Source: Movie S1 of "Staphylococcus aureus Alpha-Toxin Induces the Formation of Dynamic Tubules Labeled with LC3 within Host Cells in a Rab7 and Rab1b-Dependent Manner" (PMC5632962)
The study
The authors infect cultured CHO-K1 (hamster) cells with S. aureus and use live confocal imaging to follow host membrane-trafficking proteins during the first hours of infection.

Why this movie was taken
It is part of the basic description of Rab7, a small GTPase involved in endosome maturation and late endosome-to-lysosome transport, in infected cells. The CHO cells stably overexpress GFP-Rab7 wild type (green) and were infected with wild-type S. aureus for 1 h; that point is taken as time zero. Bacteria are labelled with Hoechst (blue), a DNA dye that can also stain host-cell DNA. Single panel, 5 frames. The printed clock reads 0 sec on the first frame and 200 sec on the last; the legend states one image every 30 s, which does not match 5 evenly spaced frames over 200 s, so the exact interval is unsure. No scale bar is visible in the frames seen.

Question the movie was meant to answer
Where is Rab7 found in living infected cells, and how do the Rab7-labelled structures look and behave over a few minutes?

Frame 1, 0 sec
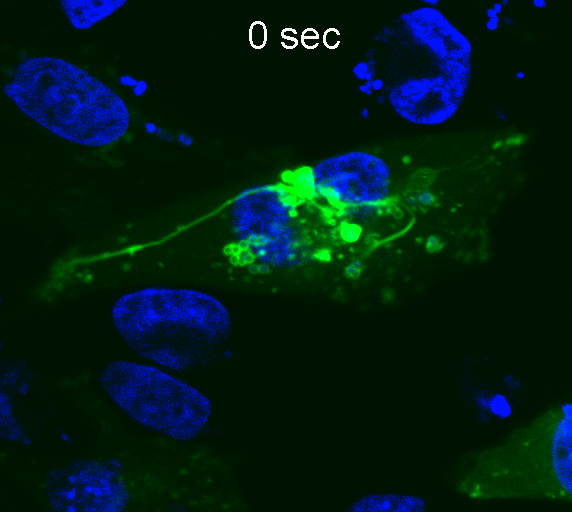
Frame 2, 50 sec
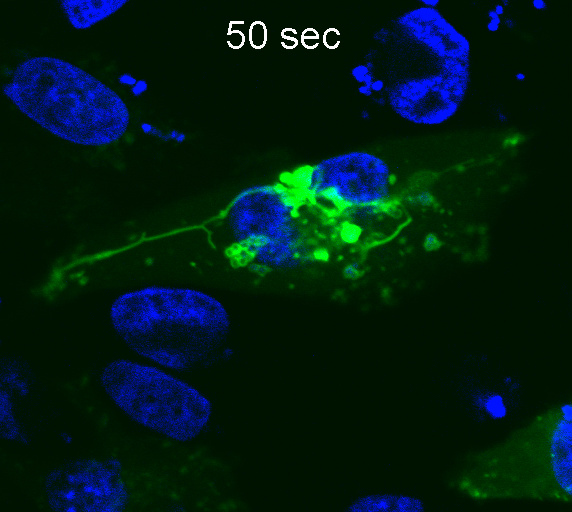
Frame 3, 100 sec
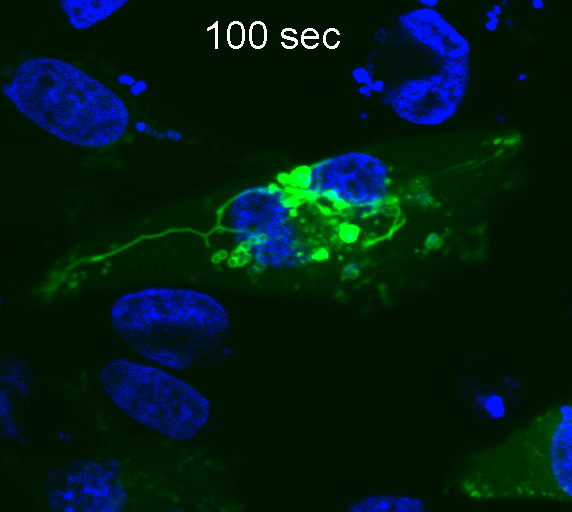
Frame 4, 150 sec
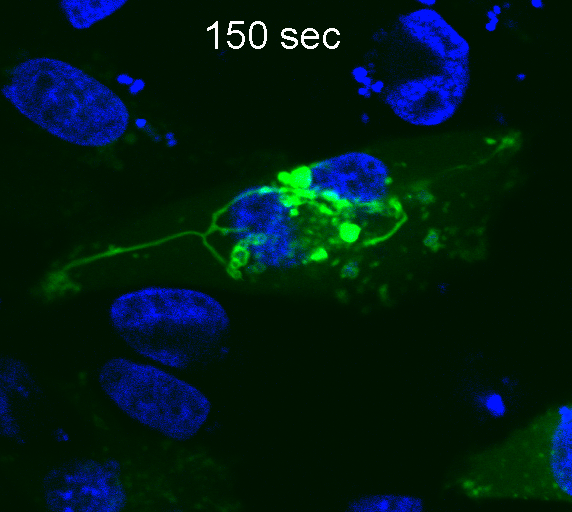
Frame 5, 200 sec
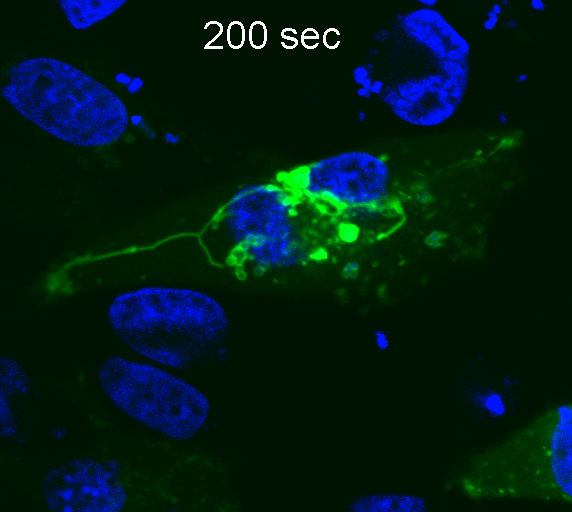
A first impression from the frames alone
Bacteria inside strong Rab7 compartments look much dimmer in Hoechst than bacteria without a Rab7 outline. Seen: in every frame, Hoechst signal enclosed by Rab7 in the central cell is weak and blurred, while clusters without a Rab7 outline near neighbouring nuclei are near saturation in the same plane. Known: Rab7 compartments are normally acidic and degradative. Inference: the cocci could be losing intact DNA, the dye could be exported or altered by low pH, or the membrane could limit staining. If real, Hoechst dimness would be a live readout of vacuole state and would undercount bacteria in Rab7 compartments. Focus depth or cluster size could also explain it.

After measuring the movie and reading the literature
Rab7-enclosed bodies stain faintly, but not uniquely
In one live infected cell, three bodies wrapped in the host protein Rab7 take the DNA dye Hoechst weakly while clusters near other cells are overexposed, but four equally faint bodies have no visible Rab7 coat, so the movie does not show that Rab7 compartments cause the dimness.

The tests that would settle this claim (an outside-only stain, a z-stack, unsaturated intensities, a pH control) cannot be run on this movie. The cause is therefore untested. 

What is seen: 3 of 3 hand-checked Rab7-rimmed bodies, all in one cell, are dim in Hoechst. Two hold at 56-87 on an 8-bit scale across five frames, and the third falls from 95 to 30. Several clusters beside neighbouring nuclei are saturated in every frame, and two isolated bright bodies read 148-219. Clipping at both ends of the scale hides the true ratio. The bodies beside the ring cluster could not be measured because a nucleus lies behind them.

The link to Rab7 fails on its own control. Four of four hand-checked dim bodies without a visible rim read 51-111, and do not differ from the rimmed ones in frame 1 (78 vs 63, p=0.63; very few objects). Of 43 rimless peaks in frame 1, 14 are bright and 29 are as dim as the rimmed group, although some of those are nuclear edge. None of 9 rimmed peaks is bright, but that is not significant (p=0.09). Low GFP in neighbours also means that a missing outline does not prove missing Rab7.

The likelier divide, inferred, is outside versus inside. The one surely free object, drifting into frame 5, is saturated. Methods say Hoechst was added to the infection medium in some live experiments. In Figure 1E, a cell with inactive Rab7-T22N contains faint, rimless round bodies with bright clusters at its edge, though these were not proved to be bacteria.

Several results speak against a simple version. A bright body sits inside a Rab7 ring in Figure 1B, next to the cell that repeats the pattern. In Video 2, bacteria labelled before infection are also slightly dimmer when enclosed, in 4 of 4 sampled frames (189/204 to 102/124), so optics or bleaching may add something. Saturated green blobs read 23-77 in blue, so some bleed-through is possible. Dead outside bacteria after gentamicin could also stain brightly. Acid lowers Hoechst-DNA fluorescence (PMC7674423), but the authors state that wild-type phagosomes did not accumulate Lysotracker.

Neither the passages read nor Figures 1, 2, 5, S1 and S2 report this difference. The nearest opened paper, PMC7674423, already shows that Hoechst brightness depends on pH and efflux. What remains is an anecdote from one cell, and a caution that live Hoechst at this gain may undercount enclosed bacteria.

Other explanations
(1) Bright outside bacteria are dead or cannot pump out dye, about 12%: gentamicin 30 min after 1 h is stated, but whether it applied here is unknown; no viability stain. (2) Focus, partial volume or cluster size as main cause, about 15%: for, single plane, R1 falls 95 to 30 and Video 2 rimmed bacteria are also slightly dimmer; against, sharp rims and matched widths for R2/R3 and single bright bodies at 148-219. (3) Acid vacuole or dye removal by it, about 6%: acidic pH lowers Hoechst-DNA fluorescence (PMC7674423); against, the paper says wild-type phagosomes did not accumulate Lysotracker and rimless bodies are as dim. (4) DNA loss, about 2%: no decline in R2 or R3 in 200 s, which is too short to exclude it; CFU is higher with active Rab7. (5) Green bleed-through or non-bacterial objects, about 5%: saturated green blobs read 23-77 in blue, overlapping R2's low values, so some contribution is possible; R1-R3 reach 56-95 with unsaturated green, 95-123.

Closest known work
Nearest opened: PMC7674423, Hoechst fluorescence depends on protonation, pH and efflux in Lactococcus and liposomes, so brightness does not track dye amount; it has no host cells or vacuoles. PMC6299164 (opened by keyword): S. aureus in macrophages, replication readout; no inside/outside Hoechst comparison in the passage found. Abstract only: PMC4634932 and PMC9361545, Hoechst as a bacterial efflux substrate/assay; PMC5381900, ABCG2 exports Hoechst; PMC9900177, GFP loss against a stable dye reports S. aureus killing. Left as new: only the anecdote that 3 Rab7-rimmed bodies in one S. aureus-infected CHO cell are Hoechst-dim.

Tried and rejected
Tracks N5, N6, N7, R4, ring cluster (and B9, one neighbour merged) jumped to brighter neighbours in a check and were dropped; R5 lies on a saturated green blob and was dropped. First segmentation merged nuclear halos with bacteria; replaced by peaks. 'All dim bodies are out of focus' rejected for R2/R3 only; R1 is not cleared. 'Prelabelled enclosed bacteria are equally bright' is too strong: they are 6-17% dimmer in Video 2. Video 3 has one enclosed pair, fading 245 to 160, too few for groups; Video 4 has no bacterial channel. Searches 22-25, 29-32, 34-35 found no direct precedent.

